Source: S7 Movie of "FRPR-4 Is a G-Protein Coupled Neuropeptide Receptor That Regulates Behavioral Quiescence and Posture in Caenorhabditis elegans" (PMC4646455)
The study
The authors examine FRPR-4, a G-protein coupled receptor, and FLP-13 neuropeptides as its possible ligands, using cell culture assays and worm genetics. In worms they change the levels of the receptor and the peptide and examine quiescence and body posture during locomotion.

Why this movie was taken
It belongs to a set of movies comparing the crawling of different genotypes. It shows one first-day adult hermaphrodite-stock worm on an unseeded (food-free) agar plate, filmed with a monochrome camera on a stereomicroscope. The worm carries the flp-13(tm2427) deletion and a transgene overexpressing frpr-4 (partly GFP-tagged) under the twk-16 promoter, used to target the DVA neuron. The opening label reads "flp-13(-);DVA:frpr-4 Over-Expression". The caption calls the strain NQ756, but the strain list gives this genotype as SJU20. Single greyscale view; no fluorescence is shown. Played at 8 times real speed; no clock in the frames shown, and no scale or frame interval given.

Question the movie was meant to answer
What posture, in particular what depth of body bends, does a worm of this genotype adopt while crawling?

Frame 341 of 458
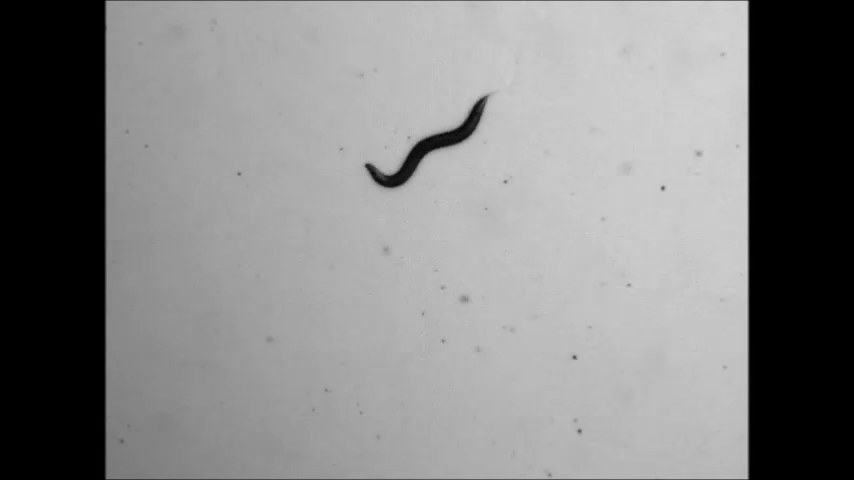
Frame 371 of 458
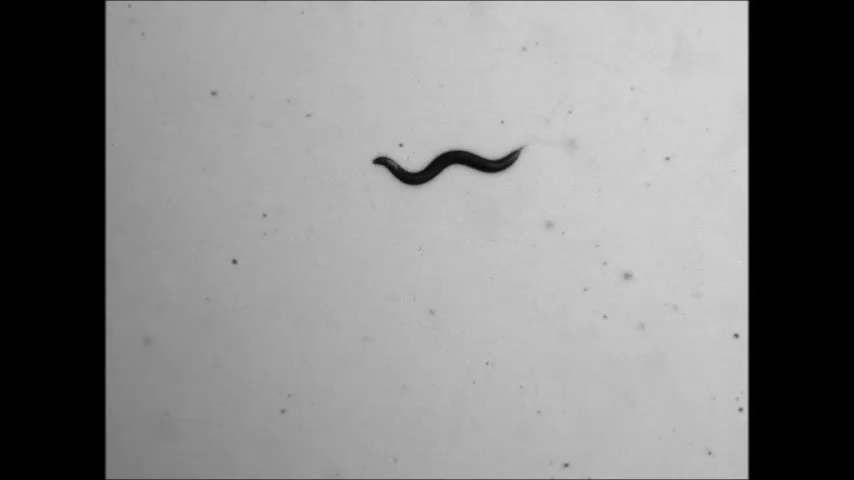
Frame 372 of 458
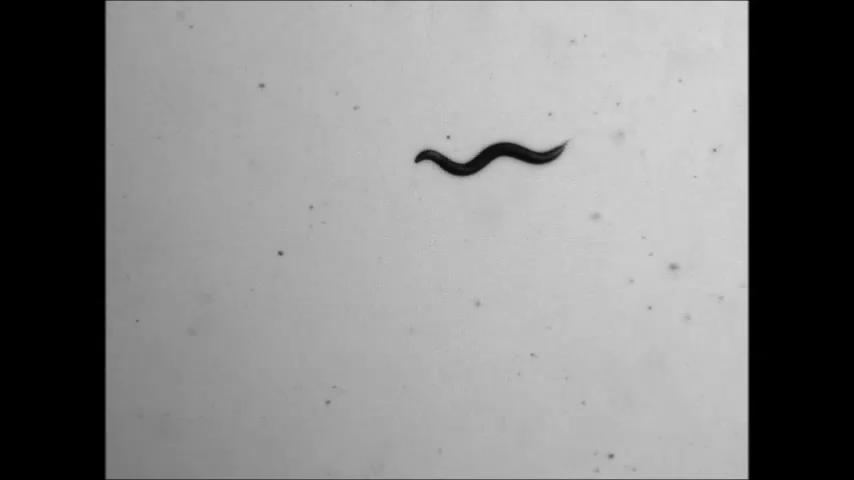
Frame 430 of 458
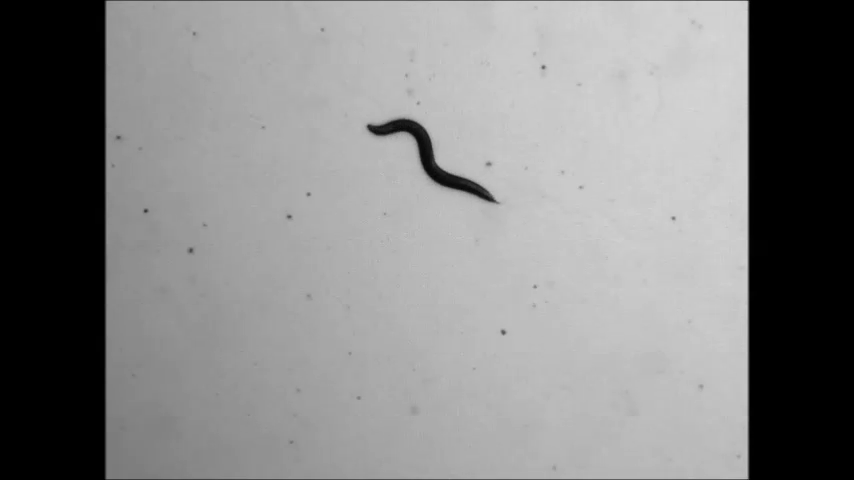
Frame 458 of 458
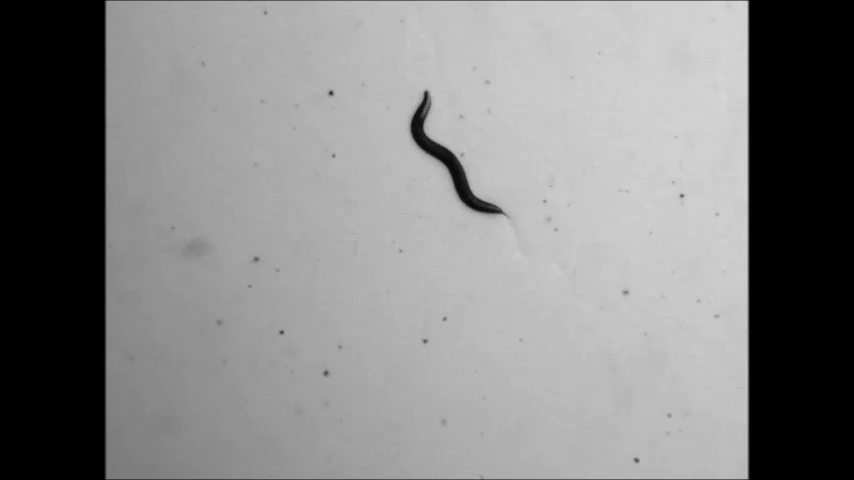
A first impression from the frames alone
The worm closes its loop and seems to rejoin its own earlier track, in nearly the same posture. Seen: the blurred mark and several specks near the worm at frames 47-74 reappear in the same arrangement at frames 430-458, apart from a plate rotation of a few degrees. Against them, the worm at frame 444 lies almost where it lay at frame 53, and at frame 458 almost where it lay at frame 66. Heading is the same and the undulation phase is similar. By-eye sideways offset is near zero at frame 444 and about one to two body widths at frame 458; most of the remaining difference is along the path. Near-right-angle bends around frame 430 occur as the paths converge, and a groove is visible behind the tail. The notes describe a loop but not its closure. Inference: steady curvature may return the worm by chance, or it may detect its old groove or a deposited chemical and steer onto it. If it follows the groove, bend shape late in the movie is partly set by the agar and is not a free readout of DVA or FRPR-4 gain.

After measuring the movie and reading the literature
Circling worm briefly runs along its old track
One worm crawling in a large circle met its own starting track once and lined up with it for about one to two body lengths, weaving out of step with the old groove before drifting away; whether it sensed the track is untested.

In this movie one worm crawls in an almost perfect circle, always turning the same way, with a radius of about 2.3 body lengths. It returns to the ground it crossed about 390 frames earlier. The place is certain: 12 of 12 late-to-early speck matches agree, with the plate turned by a few degrees.

The first reader's description holds. The body axis lies within one body width of the old axis in 42 frames (415-456), over 1.7 body lengths, and within half a width in 28. At frame 444 the worm is 3.3 px to the side of where it lay at frame 53; at frame 458 it is 1.1 body widths from its place at frame 66.

What it means is less clear, and the evidence against a plain coincidence comes first. Relative heading falls quickly on approach, flattens to about a quarter of a degree per frame while the paths touch, then falls again; my earlier, heavily smoothed path hid this. Constant curvature would have missed the meeting by several body widths, and resampling the worm's own curvature gives so close a meeting in about 2% of runs from frame 380. That figure is post hoc, for one event chosen because it looked close.

On the other side, the worm was not in its groove. Its waves are about a quarter of a cycle out of step: old and new grooves correlate 0.1 as they lie and 0.88-0.89 after sliding 15-20 px. In the overlap, new and old grooves are 7.4 px apart, whereas the worm's own tail half follows its front half to 4.0 px. The path straightened well before contact, curvature was as low elsewhere, and the worm left on the side it came from. Bend range, amplitude and speed during overlap are ordinary for this worm, so nothing here suggests that the groove altered the bend depth the movie was made to show.

I infer a chance graze (about 0.72), with loose steering onto the old track at 0.2 and true groove following at 0.05. Sensing and cause are untested; no claim is made for the genotype or for worms in general.

None of five other movies closes a loop. In two, S3 (wild type) and S5, worms meet their own grooves after turns; S3 appears to share one briefly and leave. This is by eye, since registration failed. Figs 3 and 5, S7 Fig and the text passages read do not treat paths or tracks. The nearest known paper opened reports retracing on reversal followed by veering; what remains is one forward re-encounter.

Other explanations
Loose steering onto the old track by a chemical, moisture or touch cue, without fitting into its groove: about 0.2. For: heading flattens and stays within about 7 deg over frames 421-445 with offset under 8 px; closer than the curvature nulls. Against: no phase match, leaves again, straightening starts before contact, n = 1.
Mechanical or touch-guided following in the groove, in register: about 0.05. For: the same alignment; a near-constant lag over about three waves. Against: quarter-wave mismatch in 1 of 1 encounters; head repeatedly swings 22-36 px off the old groove (frames 420, 436, 444, 452). The constant lag needs only similar wavelengths on both passes.
Deflection from the old track: about 0.02; it reaches zero offset and crosses slightly (+2 px) before leaving.
Registration or splice artefact: under 0.01.

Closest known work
PMC3391229 (opened by keyword), the nearest: worms on reversal often retrace part of their track, then abruptly veer. Same: partial overlap with own track, then departure. Differs: ours is a forward re-encounter after a full circle, a quarter wave out of step. PMC2982830 (opened by keyword): trajectories are gently curving segments with long persistence between sharp turns. Same: smooth one-sided curving. Differs: no closed circle or own-track contact in the passages read. Seen as openings only, not opened: PMC4814519, PMC2430527, PMC4653917. Left as new: one measured forward re-encounter; no general claim. Searches on own-track following found no match, but covered only titles and abstracts of open papers.

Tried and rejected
My first draft said the heading passed through zero with no plateau. That came from heavy path smoothing; the local-fit test shows a partial plateau, so the claim is withdrawn and the graze probability lowered. In-register groove following: not supported by the phase test. After each point's side offset is also removed, distance is 6.6 px as it lies and 4.2-4.4 px after sliding 10-20 px; sliding 60 px the other way gives 2.5 px, so the lag is defined only up to one wave. Groove-altered bends: not supported. S3 groove-sharing measurement failed because registration before the turn was unreliable; automatic paths in S3, S5, S6 and S8 had failed or weak links. One null test in a check ended in an error because the unrelated pair found no match.

